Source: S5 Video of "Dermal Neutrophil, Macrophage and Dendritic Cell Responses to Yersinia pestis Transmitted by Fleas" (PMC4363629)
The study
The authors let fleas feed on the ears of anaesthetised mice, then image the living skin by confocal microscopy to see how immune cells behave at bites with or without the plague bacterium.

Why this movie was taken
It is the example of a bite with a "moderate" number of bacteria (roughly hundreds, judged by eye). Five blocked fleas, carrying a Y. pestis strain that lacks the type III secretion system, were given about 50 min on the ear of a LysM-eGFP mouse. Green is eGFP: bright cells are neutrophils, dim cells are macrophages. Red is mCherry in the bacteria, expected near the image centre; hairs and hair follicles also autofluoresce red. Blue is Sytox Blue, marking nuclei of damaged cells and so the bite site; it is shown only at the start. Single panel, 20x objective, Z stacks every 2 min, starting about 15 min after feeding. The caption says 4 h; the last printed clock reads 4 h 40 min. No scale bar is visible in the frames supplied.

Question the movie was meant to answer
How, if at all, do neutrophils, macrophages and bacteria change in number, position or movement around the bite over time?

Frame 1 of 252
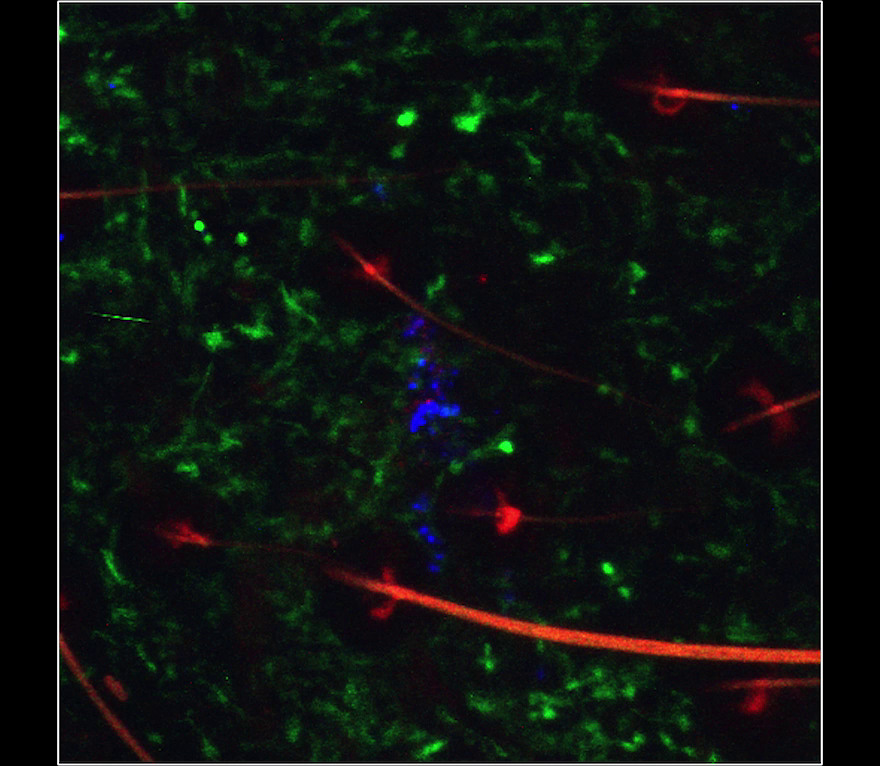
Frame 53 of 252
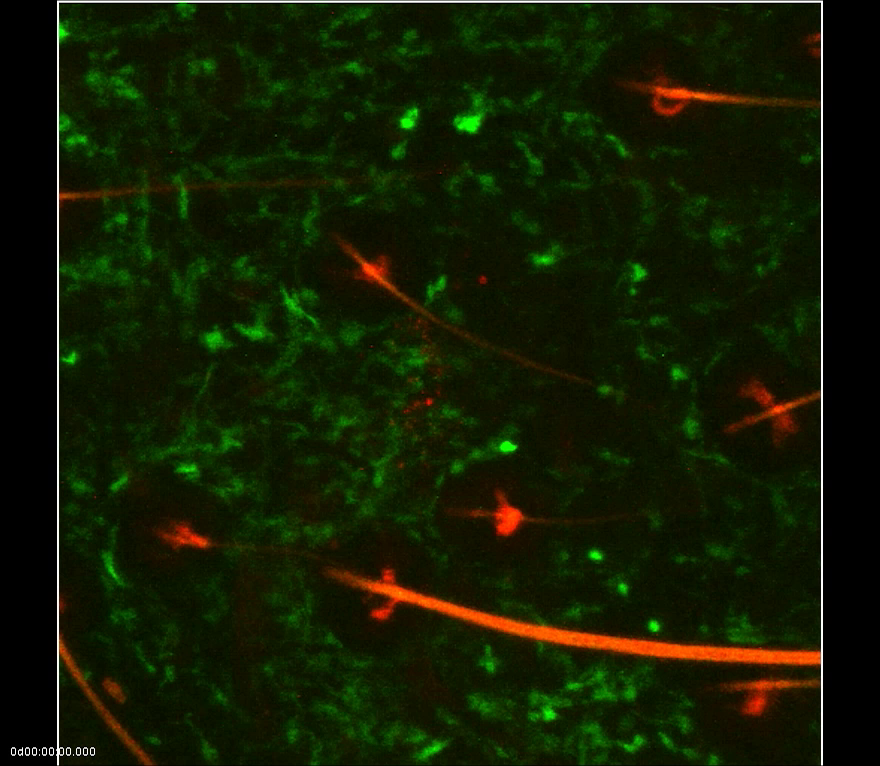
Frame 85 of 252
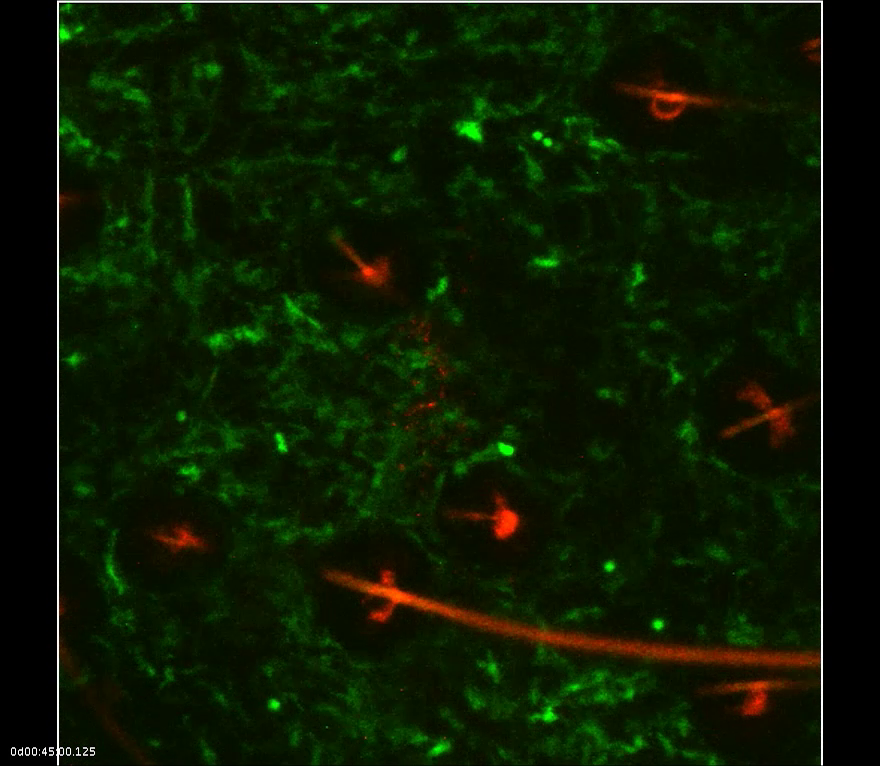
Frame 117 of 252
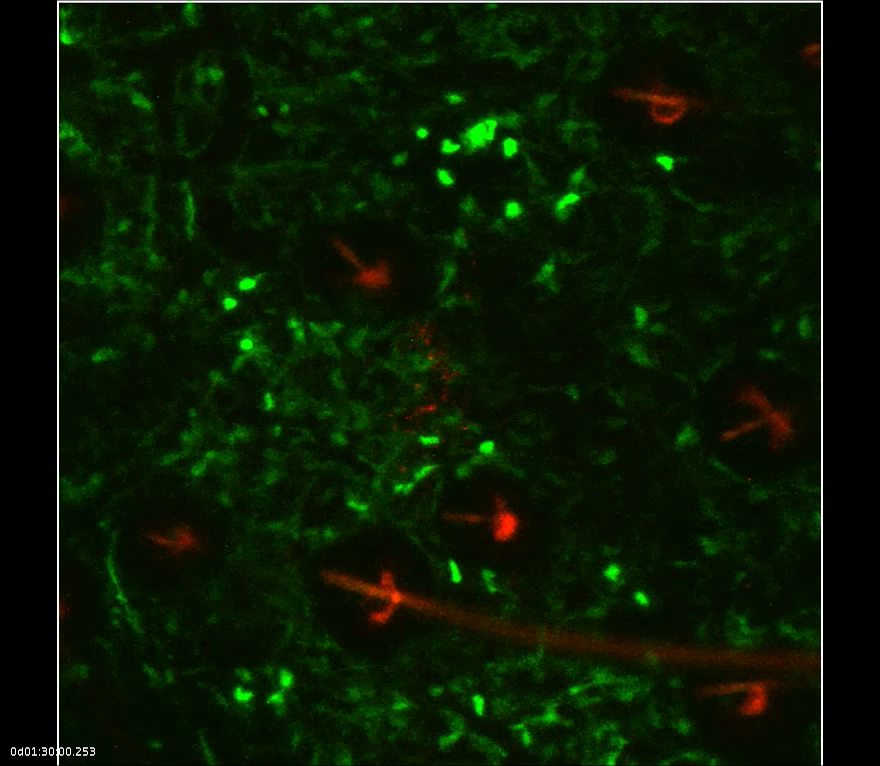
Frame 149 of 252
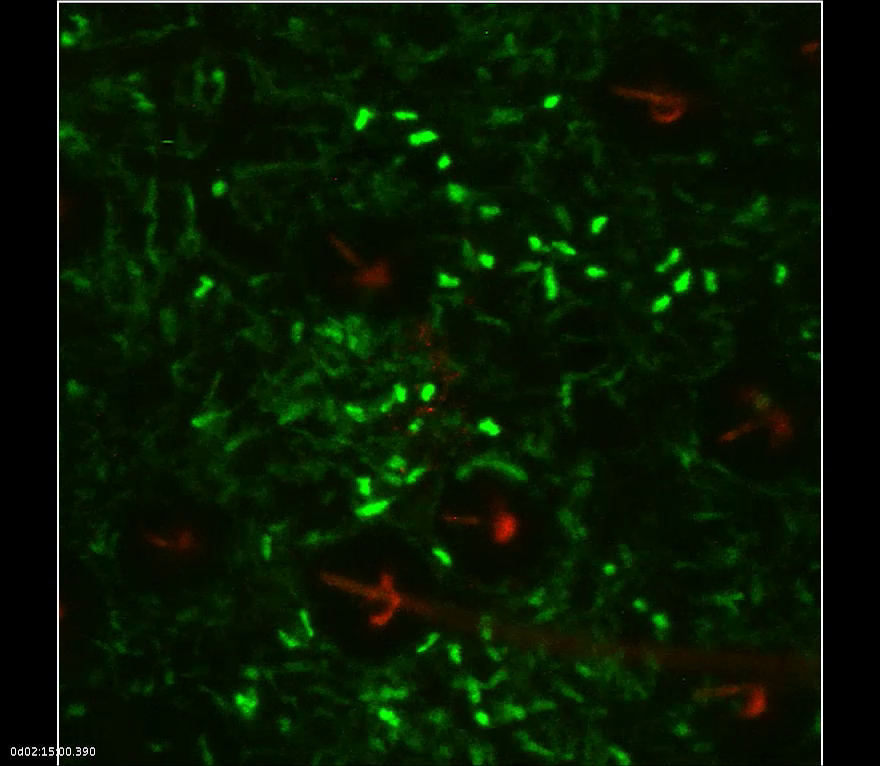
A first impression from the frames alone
The late swarm extends repeatedly up the bacterial track but not down the damaged strip that lacks visible bacteria. Frames: Sytox-positive nuclei extend below the mCherry track (frame 1), while bacteria mark only the middle and upper part (frames 53-101). After about 3 h 25 min the swarm's rim repeatedly stretches toward the upper, bacteria-bearing end (frames 206, 217, 235, 245, 252). I see no matching arm along the lower strip. Inference: this one bite contains a partial internal control, suggesting that bacterial products, beyond cell damage, set where neutrophils are held. The lower strip also has fewer damaged nuclei, and its bacteria could lie out of depth or be too dim, so the contrast is suggestive only.

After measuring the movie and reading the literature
Neutrophil swarm leans one way; cause unresolved
In one infected flea bite the immune-cell swarm reaches further toward the bacteria-marked end of the wound than toward the other damaged end, but the two ends also differ in nearby hair follicles, closeness to incoming cells and extent of damage, so the movie cannot say that bacteria are the reason.

The deciding tests (many bites binned for damage and bacteria, raw Z stacks, linked tracks) could not be run, and a test of my own first explanation came out partly against it.

The first reader proposed that this bite contains its own control: an upper wound end with damaged cells plus bacteria, a lower end with damaged cells alone, and a late swarm that extends only upward. 

The asymmetry is real in this one bite. The swarm reaches further up than down in 21 of 27 late time points. With follicle discs masked and distance matched, occupancy at 80-100 px from the core is 0.086 up and 0.003 down, up greater in 27 of 27, and higher than in any other direction measured. Beyond 100 px, where many of the lower nuclei lie, the ends are not resolved (11 of 27 and 15 of 27).

The control is imperfect. Follicle centres are free of neutrophils in 7 of 7 follicles here and nearly so in 4 of 4 in S6, and the lower nuclei lie between two of them. But those nuclei are mostly outside the empty discs, dim green there resembles open skin, and masking discs leaves the asymmetry. I therefore no longer hold that follicles alone explain it. A neutrophil group and a green streak above the wound could feed the arm; direction of travel is untested, and density dips between the two.

Bacterial holding has evidence on both sides. For it, the ends compared at 80-100 px have roughly similar Sytox cover, and two upper bacterial specks are well occupied, 0.36 and 0.76. Against it, red specks continue down to the top of the lower patch with occupancy about 0.005; the topmost bacterial speck is at only 0.069; and one or two cells stay beside bacteria-free lower nuclei for hours, giving 0.132.

Other movies cannot test the within-bite contrast (0 of 5). A compact cluster forms without visible bacteria in 2 of 3 bacteria-free movies, while large damaged patches in S1 and S2 stay nearly empty.

The paper already infers, across bites, recruitment to the bacteria and not the bite itself. Its Fig 4 shows this bite without analysis by position. The nearest other paper, on sand fly bites, has swarms at presumed vascular damage and away from some parasites.

Verdict: what is seen is an upward lean of one swarm. What is untested is its cause. Unequal surroundings are the likelier account, about 60%, against 25-30% for a local bacterial bias.

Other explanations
1. Bacteria locally bias the rim (first reader; about 25-30%). For: at 80-100 px the upper and lower ends have similar Sytox cover (0.11 at y320 versus 0.06-0.10 at y500-520), yet occupancy is 0.086 versus 0.003, 27 of 27; two upper bacterial specks have 0.36 and 0.76. Against: red specks reach the lower end with near-zero occupancy; the topmost speck is only 0.069; bacteria-free nuclei hold one or two cells for hours; one bite only.
2. Damage amount alone (about 10%). For: the swarm core sits on the largest Sytox focus (0.96); S3 swarms on a small Sytox patch without visible bacteria (0.65). Against: the distance-matched ends with similar Sytox differ; large Sytox patches in S1 and S2 stay nearly empty; the paper sees no correlation with Sytox amount.
3. Plain distance from the core (under 5% as whole cause): rejected at 40-100 px, but beyond 100 px both ends are near background, so the outer lower strip says nothing.
4. Display artefact (about 5%): a sharp horizontal edge near y 325-335 cuts the upper green signal, and the core is saturated. These affect the arm tip, and the difference is present at 40-80 px too.

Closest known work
PMC4363629 (source, passages opened): bacteria rather than the bite drive recruitment, across bites by eye score.
PMC7660907 (nearest other paper; passages opened): sand fly bites; neutrophils swarm to the presumed site of vascular damage, and parasites deposited away from it co-localise with resident macrophages but not neutrophils. Same within-bite question, different vector and pathogen, and it favours damage position over pathogen position.
PMC7372224 (passages opened): zebrafish wounds; swarms are amplified by contact with necrotic tissue and between clustering neutrophils. No flea bite.
PMC8298094 and PMC7723264 (search abstracts only): pioneer-led swarms; hair follicles as immobile obstacles to keratinocytes.
Left as new: only a distance-matched up-down asymmetry of one swarm in one flea bite, cause untested.

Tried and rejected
My own first account, that follicle discs alone explain the empty lower strip: weakened by a check and withdrawn as a sufficient cause. Drift or splicing as cause: rejected. Lowest red specks as green bleed-through: green contrast near 0, correlation 0.36 and -0.31. Rotating the strip about the right follicle: uninformative, 0.007-0.22 by angle because the swarm lies on one side. Pooling Sytox patches across movies: late occupancy within 8 px of Sytox is above elsewhere in all six movies (from 0.175 versus 0.148 in S6 to 0.314 versus 0.016 here), but other signals contaminate some channels, so no regression. S6: the red peak stays put while the green peak moves from near it to about 45-50 px right and above; saturated and already inflamed, so weak evidence. Linking cells in the arm was not attempted; the 2.5 min steps looked too long. Persistence: arm 0.49, lower strip 0.76, top group 0.35, open dermis 0.02, so cells or signal are retained in both ends.

